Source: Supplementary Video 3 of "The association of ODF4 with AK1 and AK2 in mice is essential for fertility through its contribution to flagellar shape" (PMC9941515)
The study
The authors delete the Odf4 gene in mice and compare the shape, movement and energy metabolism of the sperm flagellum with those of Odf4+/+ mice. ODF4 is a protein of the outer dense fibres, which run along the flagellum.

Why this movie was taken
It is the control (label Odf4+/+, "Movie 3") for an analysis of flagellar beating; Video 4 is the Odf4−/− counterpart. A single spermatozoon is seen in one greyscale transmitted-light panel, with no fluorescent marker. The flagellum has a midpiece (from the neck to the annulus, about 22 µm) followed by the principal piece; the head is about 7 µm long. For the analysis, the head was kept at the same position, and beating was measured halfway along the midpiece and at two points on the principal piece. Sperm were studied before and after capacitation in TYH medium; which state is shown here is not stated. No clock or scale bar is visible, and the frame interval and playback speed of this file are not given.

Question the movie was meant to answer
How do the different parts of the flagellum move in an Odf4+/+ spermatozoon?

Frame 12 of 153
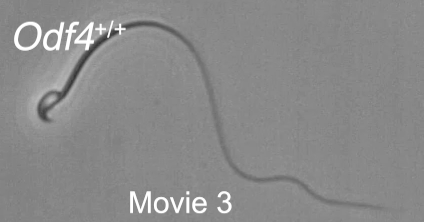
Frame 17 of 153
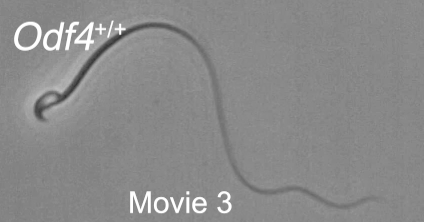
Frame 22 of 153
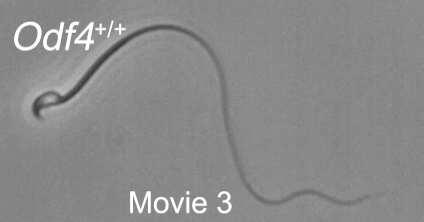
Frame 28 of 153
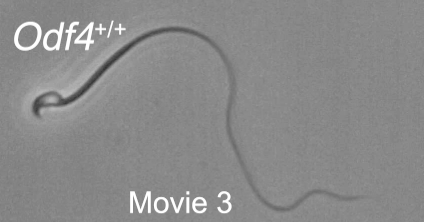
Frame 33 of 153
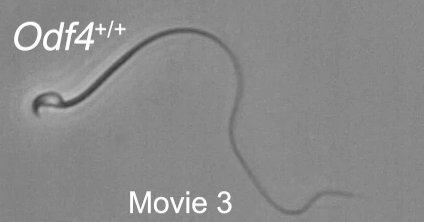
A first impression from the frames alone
New anti-hook bends are inserted in mid-tail three times, always in the same sense and next to the same neighbouring bend. Seen: local anti-hook curvature appears at about frames 6, 28 and 87 in a stretch that no anti-hook bend had reached from the neck. Each time it lies just ahead of the large pro-hook bend, whose leading shoulder tightens beside it. Each bend then grows and travels. At 87 it divides one long pro-hook region in two, so a second pro-hook bend is created without starting at the neck. No large mid-tail pro-hook bend arises alone in this way. Established: bends are usually described as starting near the neck and propagating. Inference: the principal piece may behave as its own oscillator or excitable zone, triggered where curvature falls off steeply. The small distal loop at 87 argues against simple buckling between two large bends but does not exclude drag.

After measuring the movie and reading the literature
Sperm tail makes extra bends partway along
In the one normal mouse sperm filmed here, three bends first appeared partway along the tail, where the curvature locally reversed, rather than travelling out from the neck, but they did not follow the single rule first proposed, and what starts them is unproven.

A sperm tail is usually pictured as a whip whose bends start near the neck and run to the tip. The first reader saw bends starting partway along. In this one cell, over about one midpiece cycle, that is partly right. What was not tested comes first: there is no second clean cell, no forward simulation, and no experiment on the cause.

I traced the tail in all 58 distinct frames. Five bends begin away from the neck; in 3 of 5 the local curvature truly reverses. Of the reader's three events only the one at frames 84-87 does so, about 80-85 um along. The stretch at frame 6 was already anti-hook at frame 1, and the peak at frames 25-28 splits an existing anti-hook stretch. Two events were missed: a pro-hook bend at frame 6, and an anti-hook bend from about frame 87, 42 um along, cut off from the neck bend by weak opposite curvature.

The proposed rule fails. Four of five onsets are anti-hook and one is pro-hook. Three of the four anti-hook ones lie just tipward of the large bend; the fourth is on its neck side. Sites spread from about 42 to 85 um.

Could these bends be passive? For 2 of 4 anti-hook events, drag on the tipward tail pushed against the new bend, under four analysis settings. For the frame-25 event drag pushed the right way, and for frame 6 the answer depended on smoothing. I then added passive elastic links between doublets, which can make a counterbend. No uniform link stiffness reproduced the sign pattern in 5 of 5 event-frames, and the best fit was poor (R2 0.24 or less). Yet the link term alone has the right sign at two of the peaks, so a non-uniform counterbend remains possible. Local active bending is my best guess, at about 60%.

The paper reports the consequence, not the origin. Fig. 6 gives a faster principal piece than midpiece in wild type, and a beating principal piece with a still midpiece in the knockout. Here sign phases rise from one near the neck to six near the tip, whereas Fig. 6 has PP-2 and PP-3 equal. Figs 2, 7, 8 and both supplements add no curvature analysis. Movie 4 has similar bends but beside a bead.

Multiple-frequency beating with a secondary wave is known in adhered human sperm. What is left as new is the site of the extra bends in one mouse sperm. The steep-gradient trigger zone is unsupported.

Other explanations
(a) Passive counterbend: elastic links between doublets make the tail curve oppositely, tipward of an imposed bend (PMC8048621). For: position and sense of the 3 anti-hook events tipward of the large bend; shear term has the right sign at the peaks. Against: uniform shear plus drag fails the sign pattern in 5 of 5 event-frames; the frame-87 event is neckward of the large bend. About 15%, more as a seed.
(b) Drag-driven elastic bending. For: right sign at frame 25-28. Against: wrong sign in 2 of 4 anti-hook events; drag alone fits R2 0.15. About 10%.
(c) Out-of-plane bending or roll seen in projection: untested; the distal tail goes faint. About 10%.
(d) Tracking or editing artefact. Against: bends visible in raw frames and persist. Duplicates make onsets look stepwise, and the overlay text spoils tracking at s<100 in frames 1-12. Under 5%.

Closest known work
NEAREST: PMC4448887 (opened, passages): adhered human sperm, 13 of 34 with multiple-frequency beating after 4-aminopyridine, one frame arrowed as 'an apparent secondary wave'. Same: strong bending with extra waves, head held, curvature plots. Differs: human, drug-induced; site and sense of new bends not given in the passages read. LEFT AS NEW: where in a mouse tail they appear, in one cell.
PMC5680276 (opened, passages): tethered human sperm, second harmonic; waves described as travelling down the flagellum.
PMC8159377 (opened, passages): tethered mouse sperm kymographs and energetics; regular bands, no insertion in passages read.
PMC8048621 (opened, passages): counterbend rival.
PMC10063217 (opened, passages): curvature-controlled model, active along nearly the whole tail.
PMC4354980 (opened, passages): hyperactivated mouse sperm beat at 3.7 Hz; no bend origin.
PMC10061002, PMC4749303: not opened, openings only.

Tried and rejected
Rejected: 'always the same sense' (4 of 5 onsets) and 'always the same neighbour' (3 of 4 anti-hook). First tracer failed on text overlay and looped tail, replaced. Power map too noisy near the neck. Movie 4 kymograph incomplete; only complete frames read. Drag-plus-shear static test run; it assumes uniform shear stiffness and has no passive positive control. Forward simulation not run. Seven searches found no title on mid-tail bend insertion.

